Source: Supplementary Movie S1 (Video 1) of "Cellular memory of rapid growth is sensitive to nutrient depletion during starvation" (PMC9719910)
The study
The authors follow single Escherichia coli cells as they are moved between fresh LB and spent medium (filtered supernatant of an overnight LB culture), and ask how starvation and nutrient history affect growth.

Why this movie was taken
To look inside cells during periodic medium switching in a microfluidic flow cell. The strain expresses cytoplasmic GFP and periplasmic mCherry. The movie is one grey fluorescence channel, most likely mCherry, which reports the periplasm (the space between the inner and outer membranes). In the matching experiment, stationary-phase cells start in spent medium and the perfused medium then alternates between fresh and spent LB every 20 min, at 37°C. The medium is not labelled in the frames, so exact switch times are unsure. The printed clock runs from 00:00 to 02:59, read as hours:minutes (180 frames, about 1 min apart). No scale is given.

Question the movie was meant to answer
Does the distribution of periplasmic mCherry within cells change as the medium is switched, and if so where and when?

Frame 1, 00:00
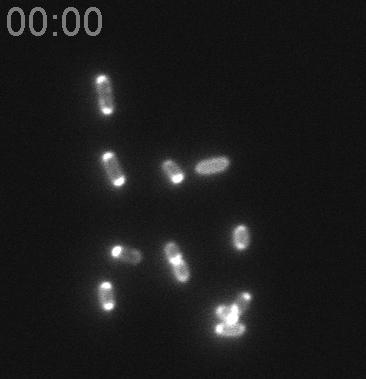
These *Escherichia coli* cells are in a starved, stationary-phase state, and in most of them the periplasm is unevenly distributed. The periplasm lies between the inner and outer membranes and contains the thin peptidoglycan wall. In a well-fed cell, turgor presses the inner membrane against the wall, so a soluble periplasmic protein should form a thin, fairly even shell. Here mCherry instead fills bright caps at one or both poles of many short rods, while their sides stay dim. Work on starved *E. coli* has shown the cytoplasm shrinking away from the wall at a pole, leaving an enlarged periplasmic pocket; that is the likely explanation here. Without the GFP channel, mCherry clumping at the poles cannot be excluded.

The cells differ. One doublet concentrates mCherry at its midcell junction, probably between two nearly separated daughters, so the pocket lies at their new poles. A stubby cell has only weak caps, and one rod is almost uniform, perhaps because its cytoplasm never retracted or its inner membrane no longer keeps mCherry out. Signals overlap in the touching group.

Alternating fresh and spent LB will test whether regrowth pushes the inner membrane back to the poles, spreading mCherry, and whether renewed starvation reopens the pockets.

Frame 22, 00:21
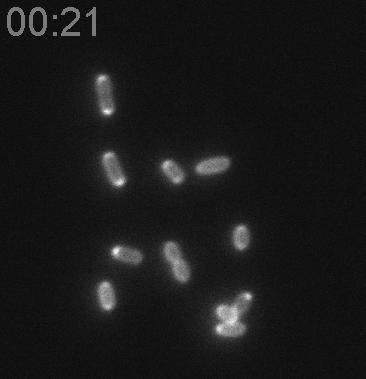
The starved cells loosen their pockets slowly and unevenly for about 20 minutes, then begin to close them together. The doublet loses its midcell concentration first, mostly by 00:04, with its constriction still in place. Caps on the smaller cells fade gradually, and the single-capped rod's body brightens slightly beside its shrinking cap. Both long rods keep bright caps through 00:20 and start to lose them only at 00:21, when the total signal drops by about 7% in a minute after falling only 13% in the previous 20. The rods hardly lengthen.

The cells began in spent medium, so this sudden shared change probably marks the first fresh LB: cells take up nutrients and ions, water follows, and the cytoplasm swells back against the wall before growth becomes visible. The switch is unmarked, so that link is inferred. The earlier, slower loss needs another cause, perhaps partial recovery as flow renews oxygen or changes osmolarity; this is a guess.

A freely diffusing periplasmic protein should mix within seconds, so a decline lasting minutes probably tracks the pocket's shrinking volume. Bleaching alone would not brighten a body, but saturated caps may hide early losses. Dissolving mCherry clumps remain possible.

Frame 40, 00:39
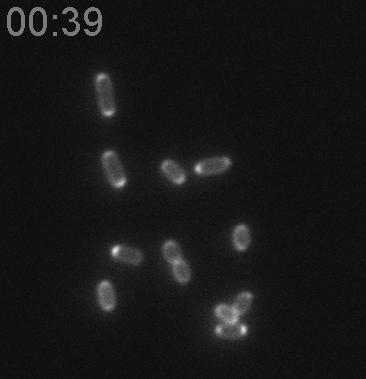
The cells close their polar pockets quickly, then some reopen them. Between 00:21 and 00:25 caps shrink across the field, and the single-capped rod's cap loses over 40% of its brightness as its body brightens by about a tenth, which supports mCherry spreading out of the pocket. The shared timing fits fresh LB restoring turgor.

By 00:30 the single-capped rod has refilled the same pole while its body dims, and the initially uniform rod gains a cap at one end. The lowest cell of the touching group brightens at both poles by 00:36–00:39. This reopening starts only about eight minutes after closure began, probably too early for a 20-minute fresh period to have ended. These cytoplasms may therefore fail to hold their regained turgor in fresh LB, or the envelope may expand faster than the cytoplasm fills it; both are guesses, and mCherry regathering within the periplasm is possible.

Reuse of one pole suggests a weak spot where the inner membrane detaches most easily. The stubby cell and doublet form no large cap in this interval, and the group's upper cell loses its tip signal.

Many cells now show a rim around a darker interior, as expected for a thin periplasmic shell, and the doublet gains a faint line at its constriction, possibly septal periplasm. The longest rod lengthens only slightly.

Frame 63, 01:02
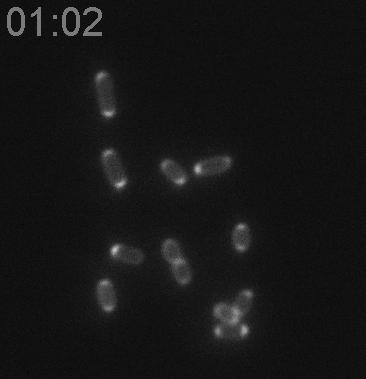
The cells retract again, this time together, hold their pockets open for about 20 minutes, then begin to refill. At 00:41 caps brighten across the field, and they stay strong relative to the cell bodies until 01:00, as expected if the cytoplasm has shrunk and the periplasm widened at the poles. By 00:47–00:51 the stubby cell has caps at both poles, the doublet has refilled its midcell pocket, and the initially uniform rod has gained a second cap.

Closure starts abruptly at 01:01: within two minutes caps fade sharply, most clearly in the doublet and stubby cell, while the lowest cell of the group keeps both. The total signal also jumps by about 7% at 00:41 and falls by about 12% at 01:01. Moving mCherry around should not change its total, so these steps probably reflect an effect of the medium on fluorescence or optics. Their 20-minute spacing fits spent LB arriving, then fresh LB returning, though no label confirms it.

Reuse of the midcell junction supports site-specific detachment. Bodies brighten little as caps fade, so the drop in signal exaggerates the loss. The longest rod and doublet are only slightly longer, so these shifts far outpace growth.

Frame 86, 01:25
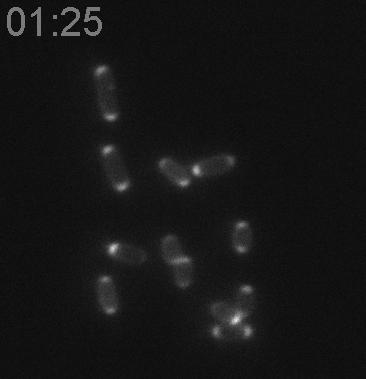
The cells complete another cycle: most reduce their polar pockets while growing, then reopen them. In the stubby cell and doublet, mCherry is nearly even by 01:05–01:10. The stubby cell and the longest rod regain weak caps by 01:16–01:17, while cells are still lengthening. At 01:21 caps and total signal then jump within a minute, 40 minutes after the previous jump, and bodies dim beside the strengthened caps. That matches a full fresh-spent cycle, with spent LB probably returning at 01:21; the earlier weak caps suggest that pockets can start to reopen late in a fresh period.

Growth is now clear: the longest rod lengthens by roughly a fifth, mostly by 01:21. The single-capped rod and the group's lowest cell also lengthen slightly while keeping bright caps, so complete pocket closure is not required for elongation.

Between 01:17 and 01:25, the doublet's lower daughter swings at the junction, where mCherry forms a sharp band. The daughters' new poles probably draw back from a shared septal wall while still attached. The touching group also gains a bright junctional focus, but overlapping caps could produce it.

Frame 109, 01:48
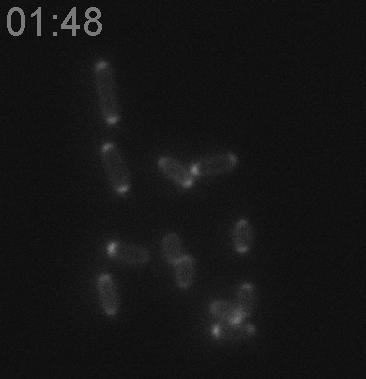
The cells hold their polar pockets open through about 01:40, then quickly close many of them as growth resumes. Between 01:40 and 01:44 the doublet loses its bright septal band, the stubby cell's caps weaken, and the touching group's junctional focus becomes diffuse. This closure comes roughly 40 minutes after the last, again matching the medium cycle, so fresh LB has probably returned.

The longest rod barely changes length while its pockets are open, then extends by roughly a tenth by 01:48. A jump this early probably combines turgor stretching the wall with renewed synthesis. The doublet's lower daughter also lengthens, and mCherry now outlines its rounded new pole, suggesting that its cytoplasm has refilled that end.

Refilling is uneven: the single-capped rod lengthens slightly with its pocket still open, and the group's lowest cell keeps one cap brighter than the other. Cell bodies do not brighten as caps fade, so a focus change may exaggerate the loss, but it would not explain the lengthening.

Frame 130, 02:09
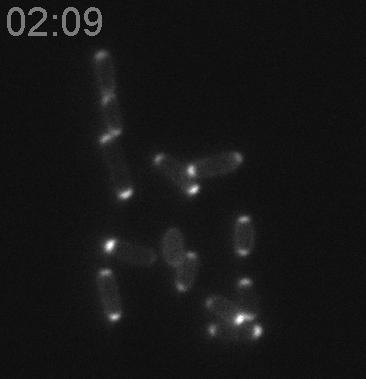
The cells elongate with their pockets small, then reopen them, and the longest rod now opens one at a future division site. From 01:48 to 01:58 most caps stay weak while the rods lengthen, the longest by more than a third over the whole interval. Caps sharpen from about 02:02 and are strong by 02:09, roughly 40 minutes after the previous opening, consistent with spent LB returning.

Near the middle of the longest rod, mCherry appears faintly at 02:02 and forms a clear band by 02:09. In other plasmolysis work, the inner membrane also detaches at division sites, so septation has probably begun here. The bright line at this rod's lower end is different: growth has pushed two cells' poles together, and their caps abut.

The doublet's daughters now behave independently: the lower one gains caps at both poles while the upper stays even, so their cytoplasms have probably separated. The single-capped rod lengthens without closing its pocket. Sharper focus may exaggerate the final brightening, but not the new midcell band.

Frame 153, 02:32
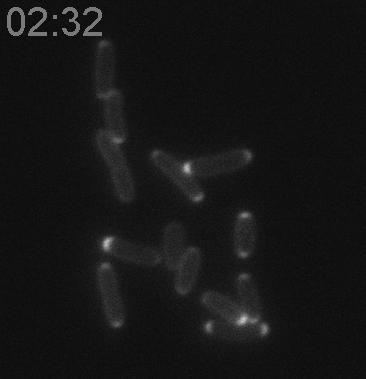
The cells hold their pockets open without visible lengthening until about 02:20, then refill them and resume growth, and the longest rod completes, or nearly completes, division. Total signal drops at 02:21 and caps close over the next few minutes, again 40 minutes after the last closure, so fresh LB has probably returned. The cell below the longest rod loses its lower cap by 02:28 as its nearly invisible body brightens. Unlike in the previous two closures, some bodies brighten as caps fade, which supports redistribution. A focus shift may contribute, but the doublet's upper daughter, which has no cap to empty, dims instead.

The longest rod's midcell band narrows by 02:24 to a thin line, and by 02:32 its halves sit sideways to one another. The swelling cytoplasms have probably pressed back against the septum, and renewed elongation pushes the daughters out of line. The cell below likewise slides alongside its neighbour.

Refilling remains uneven: the single-capped rod lengthens while its cap shrinks to a crescent, as if its cytoplasm is advancing into the pocket, and the stubby cell keeps both caps yet lengthens by roughly a seventh.

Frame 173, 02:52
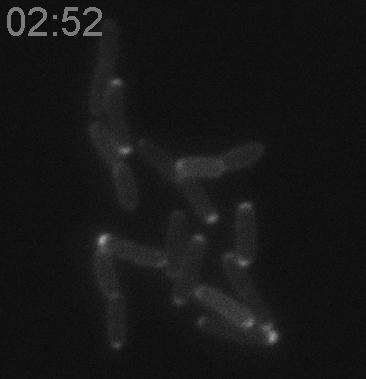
The cells have entered their fastest growth and several are dividing. Between 02:32 and 02:52 the rod below the single-capped cell lengthens by roughly half, and even the stubby cell extends clearly while keeping caps. That rod and the lowest cell of the chain each develop a midcell line and bend, as expected when a septum makes a flexible joint. The total signal rises by about a tenth or more despite bleaching, so growing cells are probably making new mCherry.

The rod of the crossed pair forms such a line by about 02:42. Its pole pocket then drains by 02:52, and only the daughter on that side brightens, up to a sharp edge at the septum. Probably the pocket's mCherry spreads but cannot cross, so the daughters' periplasms are largely separate. Overlap with the dim cell beneath cannot explain brightness along that whole daughter.

The widespread reopening due near 02:41 does not occur. A few cells gain modest caps, including the chain's middle cell and the doublet's lower daughter, but these begin by about 02:36–02:38, like the weak late-fresh reopening of earlier cycles. The field-wide jump in signal that accompanied each earlier opening is also absent. With elongation continuing, this suggests that fresh LB persists rather than that cells withstand spent LB. Some bodies blur, so their dimming is uncertain.

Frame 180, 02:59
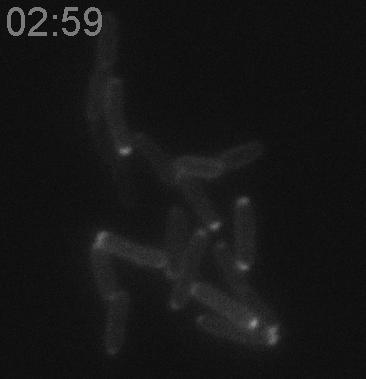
The cells keep growing to the end, and several drain their remaining polar pockets instead of reopening them together. One rod loses its upper cap by 02:54 but keeps the lower one. A dividing rod nearly loses the weak cap at its free pole, and by 02:57–02:59 its daughters sit offset at the septum, probably because elongation pushes them against a nearly finished joint. The stubby cell lengthens by roughly a seventh in seven minutes with both caps intact, again showing that growth does not require full closure.

Both daughters of the crossed pair's dividing rod dim by 02:58–02:59, the brighter one to a rim around a darker interior. The field as a whole dims over these last minutes, so focus is the likely cause, and this does not test whether mCherry can cross the septum. A cell in the upper chain nearly vanishes from 02:56 to 02:58, probably by tilting out of focus, though lysis cannot be excluded.

Overall, mCherry gathered at poles and division sites in 40-minute cycles that grew stronger up to 02:20, then did not recur as growth continued. Cytoplasmic retraction in spent LB best explains this, but unlabelled media and the missing GFP channel leave it inferred.

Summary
*E. coli* surrounds its cytoplasm with a periplasm that should stay thin while turgor presses the inner membrane against the wall. When the cytoplasm shrinks, the periplasm probably widens where the inner membrane detaches, and mCherry collects there. At 00:00 most starved cells carry bright polar caps, and one doublet has a midcell focus. Some fade slowly, then nearly all close quickly from 00:21. Strong caps form together at 00:41, 01:21 and 02:01 and close from 01:01, 01:41 and 02:21. Weaker caps return in some cells partway between closure and the next opening, clearest at 00:30 and 01:16. Elongation becomes clear by 01:21, and the longest rod grows mainly while its pockets are small, stalling while they are strongly open. That rod forms a midcell band by 02:09 and a thin septum by 02:32. After that, growth is fastest, several cells form septa, and no widespread reopening occurs before 02:59. The total signal falls by about 60% until about 01:57, probably mostly through bleaching. It then recovers partly, rising by about a sixth between 02:24 and 02:52, so growing cells are probably making new mCherry.

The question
The movie answers this well for mCherry, less directly for its cause. The distribution moves between polar or septal concentrations and a thin, more even shell, with openings 40 minutes apart and closures 20 minutes after each. Total signal steps by 7–19% within a minute or two at 00:21, 00:41, 01:01, 01:21, 01:41, 02:01 and 02:21, even in a daughter that keeps no cap. Redistribution cannot easily do this, so the steps probably mark medium exchange: caps strengthen at each rise (spent LB) and shrink at each fall (fresh LB). No step occurs near 02:41, so the missing reopening probably means that fresh LB continued. Cells differ in timing, and some never close fully. The early fade and weak late-fresh caps show that medium is not the only influence. GFP is not shown, so cytoplasmic retraction is inferred. A phase-contrast movie from the same study supports it: one cell's dense cytoplasm shortens by roughly a tenth at one pole and refills, though its conditions are unlabelled.

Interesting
1. The single-capped rod reuses one pole throughout and keeps signal there at 02:59, after more than doubling in length. That pole may be old, with weak membrane–wall attachment or trapped aggregates. I am confident of the persistence but not the cause. Tracking pole age, imaging GFP and photobleaching the cap would separate these.

2. The stubby cell nearly triples in length and has both caps at the end, with no visible septum. Wall growth along its sides may not need a cytoplasm pressed against the poles, and its division may be delayed. I am fairly sure of the growth. A fluorescent D-amino acid would show wall synthesis, and labelled FtsZ would show division readiness.

3. In the crossed pair's dividing rod, mCherry spreads through one daughter by 02:52 but stops at the septum. The daughters' periplasms may separate before the cells part. My confidence is moderate, because cells overlap and focus shifts. Bleaching one daughter's periplasm and watching the other would test it.

